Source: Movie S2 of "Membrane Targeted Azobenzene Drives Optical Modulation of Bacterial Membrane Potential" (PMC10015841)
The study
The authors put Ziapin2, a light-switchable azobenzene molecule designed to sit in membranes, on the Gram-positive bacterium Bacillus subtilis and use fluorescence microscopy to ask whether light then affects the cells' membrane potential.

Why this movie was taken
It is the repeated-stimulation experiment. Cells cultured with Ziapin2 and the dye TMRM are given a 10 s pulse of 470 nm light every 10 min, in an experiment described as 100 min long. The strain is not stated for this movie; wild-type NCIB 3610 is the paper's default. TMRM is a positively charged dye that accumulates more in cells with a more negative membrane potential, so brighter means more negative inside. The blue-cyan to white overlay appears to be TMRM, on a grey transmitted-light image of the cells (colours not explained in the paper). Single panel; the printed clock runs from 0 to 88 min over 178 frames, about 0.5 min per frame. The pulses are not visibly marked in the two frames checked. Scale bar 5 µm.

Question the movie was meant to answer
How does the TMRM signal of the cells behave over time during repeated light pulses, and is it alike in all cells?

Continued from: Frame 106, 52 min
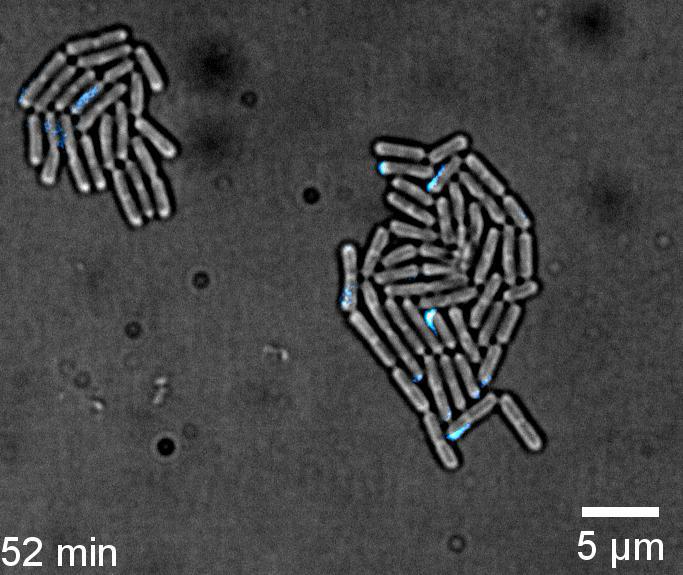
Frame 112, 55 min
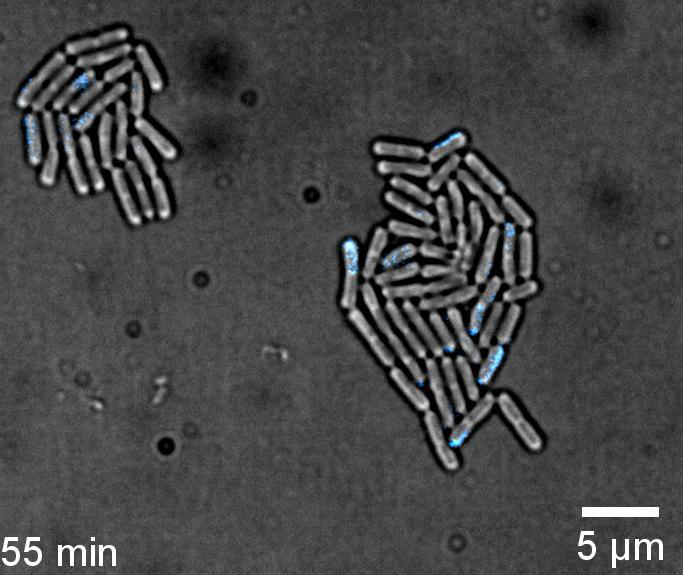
The cells are in the sparse, independent phase after the fifth surge, with no field-wide rise, as expected about three minutes before the next probable pulse. The smaller microcolony goes fully dark at 53 min, then its topmost rod and a short rod beneath it flare at 54 min and empty within half a minute as other rods glimmer. In the larger one, two left-flank rods light together at 54 min, and a central rod goes from empty to brightly labelled and back within about a minute near 55 min. Such fast reversal again suggests a brief ion flux, perhaps potassium, that each cell shuts off itself.

Duration still differs: the slanted basal rod keeps TMRM along one side throughout, dimming only by 55 min, though such one-sided signal could partly be image misalignment. The leftmost rod's lower half empties by 53 min, and its upper half fills from 54 min, again alternating like separate sisters.

The central wedge, which lies in the gap between rods, vanishes by 53 min, so it was probably transient dye at the cell edge, not fixed misalignment alone.

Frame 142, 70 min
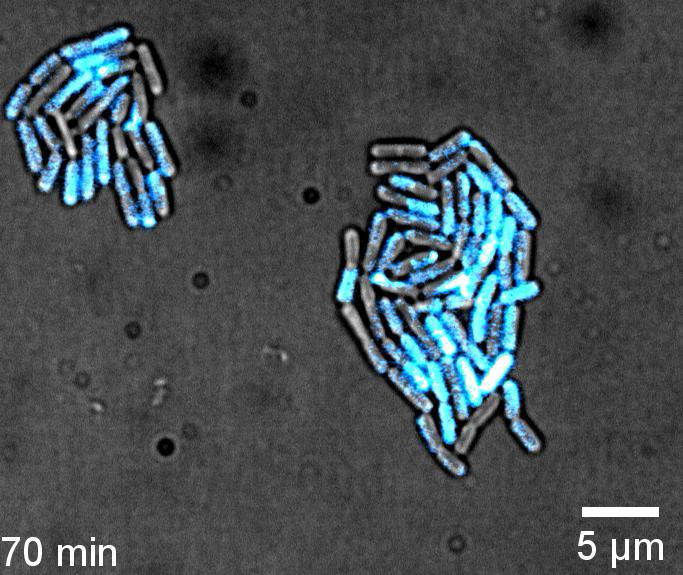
The cells have completed a sixth shared hyperpolarization and are well into a seventh. TMRM fills both microcolonies at 60 min, leaves most rods by 61 min, flickers singly until 68 min, then returns at 69-70 min. About 10 min spacing over seven episodes strongly favours an external trigger, probably the 470 nm pulse. The strong seventh response argues against progressive fatigue or dye loss.

The cells still differ in timing. In the larger colony, two top-left rods fill strongly at 69 min and are dark by 70 min, as right-side rods fill. The slanted rod at the lower right stays labelled, mostly along one side, from 62 to 68 min, is dark for about a minute, then saturates by 70 min, so any refractory period there is no longer than about a minute and a half. Probably each cell gates its own ion flux, perhaps potassium.

The lower-right rod has visibly divided, and its two daughters hold unequal TMRM. Continued growth suggests the cells tolerate these cycles.

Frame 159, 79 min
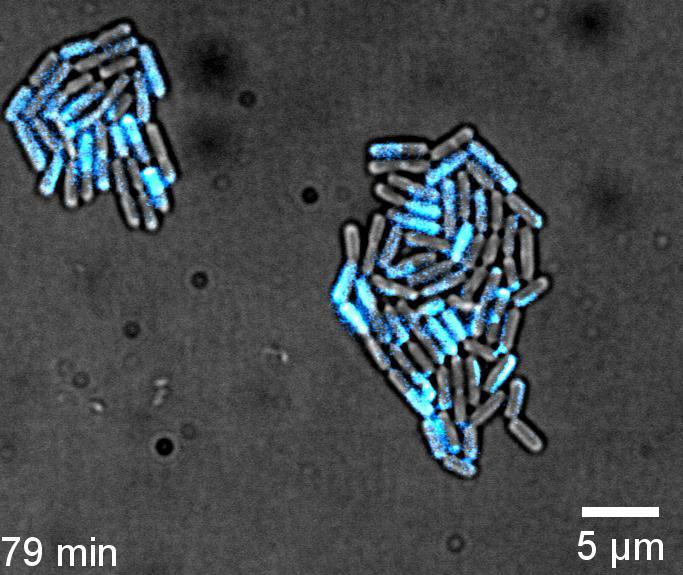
The cells finish the seventh shared hyperpolarization, pass through a quiet phase and begin an eighth, still about 10 min apart. By 72 min the smaller microcolony is essentially empty of TMRM and only a few rods of the larger one remain labelled, so the ion flux, perhaps potassium efflux, has probably been shut off or balanced in most cells. Scattered rods then fire briefly from 73 to 76 min. Somewhat more of the larger colony is labelled at 77 min, and signal spreads through both colonies by 79 min, as expected for another 470 nm pulse.

The leaders have changed again: left-flank and left-central rods are strongest, whereas many right-side rods, bright at 70 min, are weak or still dark. Along the left flank, the middle rod is bright at 77 min, dims at 78 min and refills by 79 min; its lower neighbour fills from 78 min, while the rod above stays dark, so touching cells still respond separately. A rod inside the lower left flank saturates at 78 min and has largely emptied as the shared surge begins. The response is still patchy, but this is its onset and late cells may yet fill, so this does not show fatigue.

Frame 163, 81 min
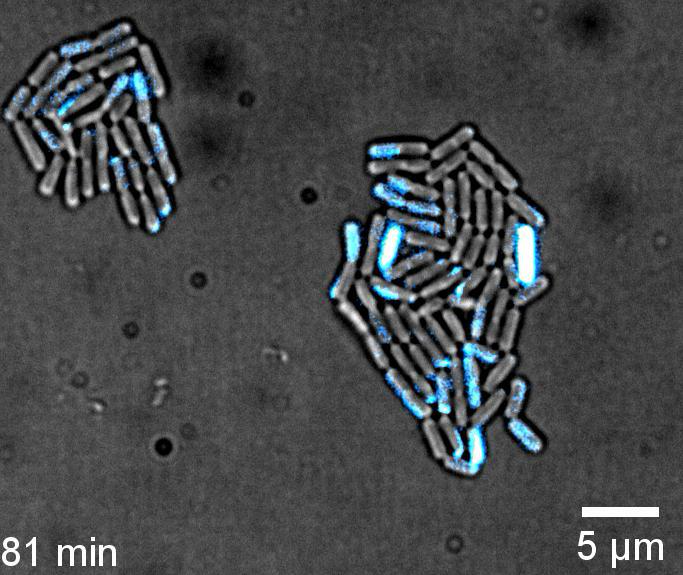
The cells complete the eighth shared hyperpolarization and reverse it within about two minutes. Nearly every rod in both microcolonies holds TMRM by 80 min, including the right-side rods that were weak at 79 min, so the patchiness I noted was late onset rather than fatigue. Most then empty by 81 min, the steepest loss coming in the last half minute, as expected if the underlying ion flux, perhaps potassium efflux, shuts off.

Early cells again tend to finish early: the middle left-flank rod and its lower neighbour empty while the colony peaks. The middle rod then refills briefly as the lower one stays dark, so emptying does not leave it refractory for long. Conversely, a right-edge rod and a left-central rod, both dark as most others filled, saturate late and remain so at 81 min. They probably opened their conductance later, but their unusual brightness could also reflect stronger polarization or uptake of dye released by emptying neighbours.

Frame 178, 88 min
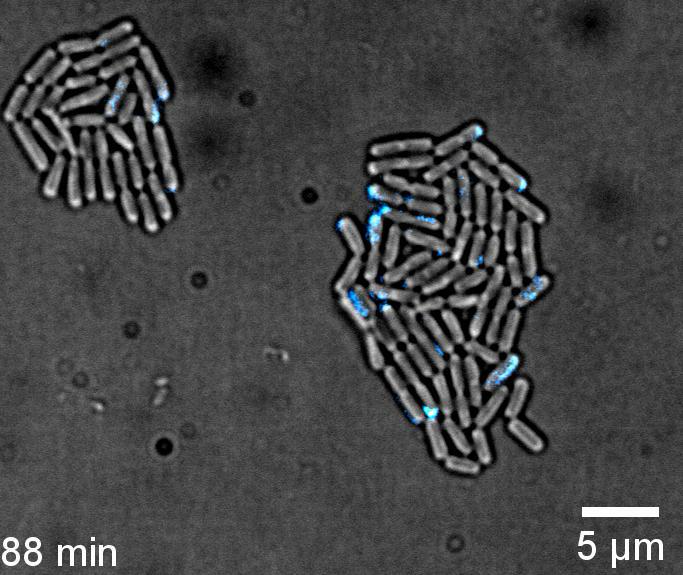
The cells close out the eighth response and spend the last minutes firing singly, ending just before a ninth pulse would be expected to act. The two late, saturated rods at the right edge and left-central part of the larger microcolony lose their TMRM by 82 min, so they opened late but did not hold long. By 83 min only a few rods are labelled. Two touching left-central rods then light together at 85 min; one holds its dye for about a minute, while the other goes dark within half a minute and fires again at 86 min, so neighbours that start together still follow separate courses. Both are nearly empty by 87 min, as a left-flank rod and two right-central rods shine instead. In the smaller colony, one rod flares at 85 min and another at 86 min. Each cell probably still gates its own ion flux, perhaps potassium.

By 88 min most rods are dark, with scattered remnants and no shared surge. Cell number has more than doubled since the start, so the cells stay viable. The 10 min synchrony fits the pulses, but without controls here, Ziapin2's role remains inferred.

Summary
Each Bacillus subtilis rod maintains its own membrane potential, probably by balancing proton pumping against ion fluxes, and takes up more TMRM when its interior becomes more negative. The cells start unevenly but strongly loaded and fall below the display's lower limit within 1-2 min, probably at the end of an earlier episode, since they do so when the later rhythm would predict. Both separate microcolonies then hyperpolarize together eight times, reaching half-peak at about 8.2, 18.3, 28.4, 38.3, 48.4, 58.6, 68.5 and 78.6 min, a spacing of 10.0-10.1 min with the two colonies within about 0.1 min of each other. Each surge lasts about 1.5-1.9 min at half height. Labelled area covers some 65-85% of the colonies at every peak, with no weakening, although display saturation hides differences in peak size and weak signals are cut off.

Between surges, single cells fire for under a minute to several minutes. The shared rhythm points to an external trigger, probably 470 nm light isomerizing Ziapin2 in the membrane. The ions responsible are not shown; potassium is a guess, though potassium efflux through YugO underlies hyperpolarization after electrical stimulation in B. subtilis (PMC6511025). Cells keep dividing, more than doubling in number by 88 min, so they tolerate these cycles.

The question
The movie answers this clearly for TMRM timing and variation, but only partly for cause. Nearly all cells gain and lose TMRM in repeated pulses about 10 min apart (frames at 9, 19, 29, 39, 50, 60, 70 and 80 min); 93-100% of the rods that could be outlined respond in each surge, though glare from neighbours may inflate this. The cells are not alike: onset, brightness and duration differ, leaders change, and single cells also fire between surges (22, 36, 45, 55 and 86 min). Many apparent non-responders were simply late. The paper's other movie, of one pulse, also shows TMRM rising in most cells and then declining over minutes. A later paper from the group that uses Ziapin2 attributes such spikes in B. subtilis to it (PMC12021945), but blue light alone hyperpolarizes E. coli (PMC11928028). The pulses here are unmarked and neither movie has a control without Ziapin2 or light, so this movie cannot establish Ziapin2's role or exclude a direct light response.

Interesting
First, cells fire alone between shared surges, some twice within about two minutes. The membrane may be excitable, with pulses synchronizing an existing behaviour. I am confident of the flashes, less of the mechanism. Recording without pulses or Ziapin2, and in potassium-channel mutants or altered external potassium, would test it.

Second, halves of several rods alternate, with a sharp midpoint step (7, 39 and 55 min). Sister compartments may become electrically independent before they visibly separate. I am moderately sure: misalignment or tilt explains one-sided rims and signal in gaps between cells, but not well a step across the middle of a rod. A membrane or division-protein marker imaged with TMRM would time septum closure against this divergence.

Third, cells that fill early tend to empty early, but only modestly: the rank correlation of onset with ending is positive in all eight surges, 0.2-0.7, and convincing in most but not all. Each cell's episode lasts about 1.5 min, so a cell may have an intrinsic shut-off delay, or late cells may take up released dye. Confidence is low to moderate, because half-minute frames are coarse. Single-cell tracking with dye perfusion and a second voltage reporter would distinguish these.

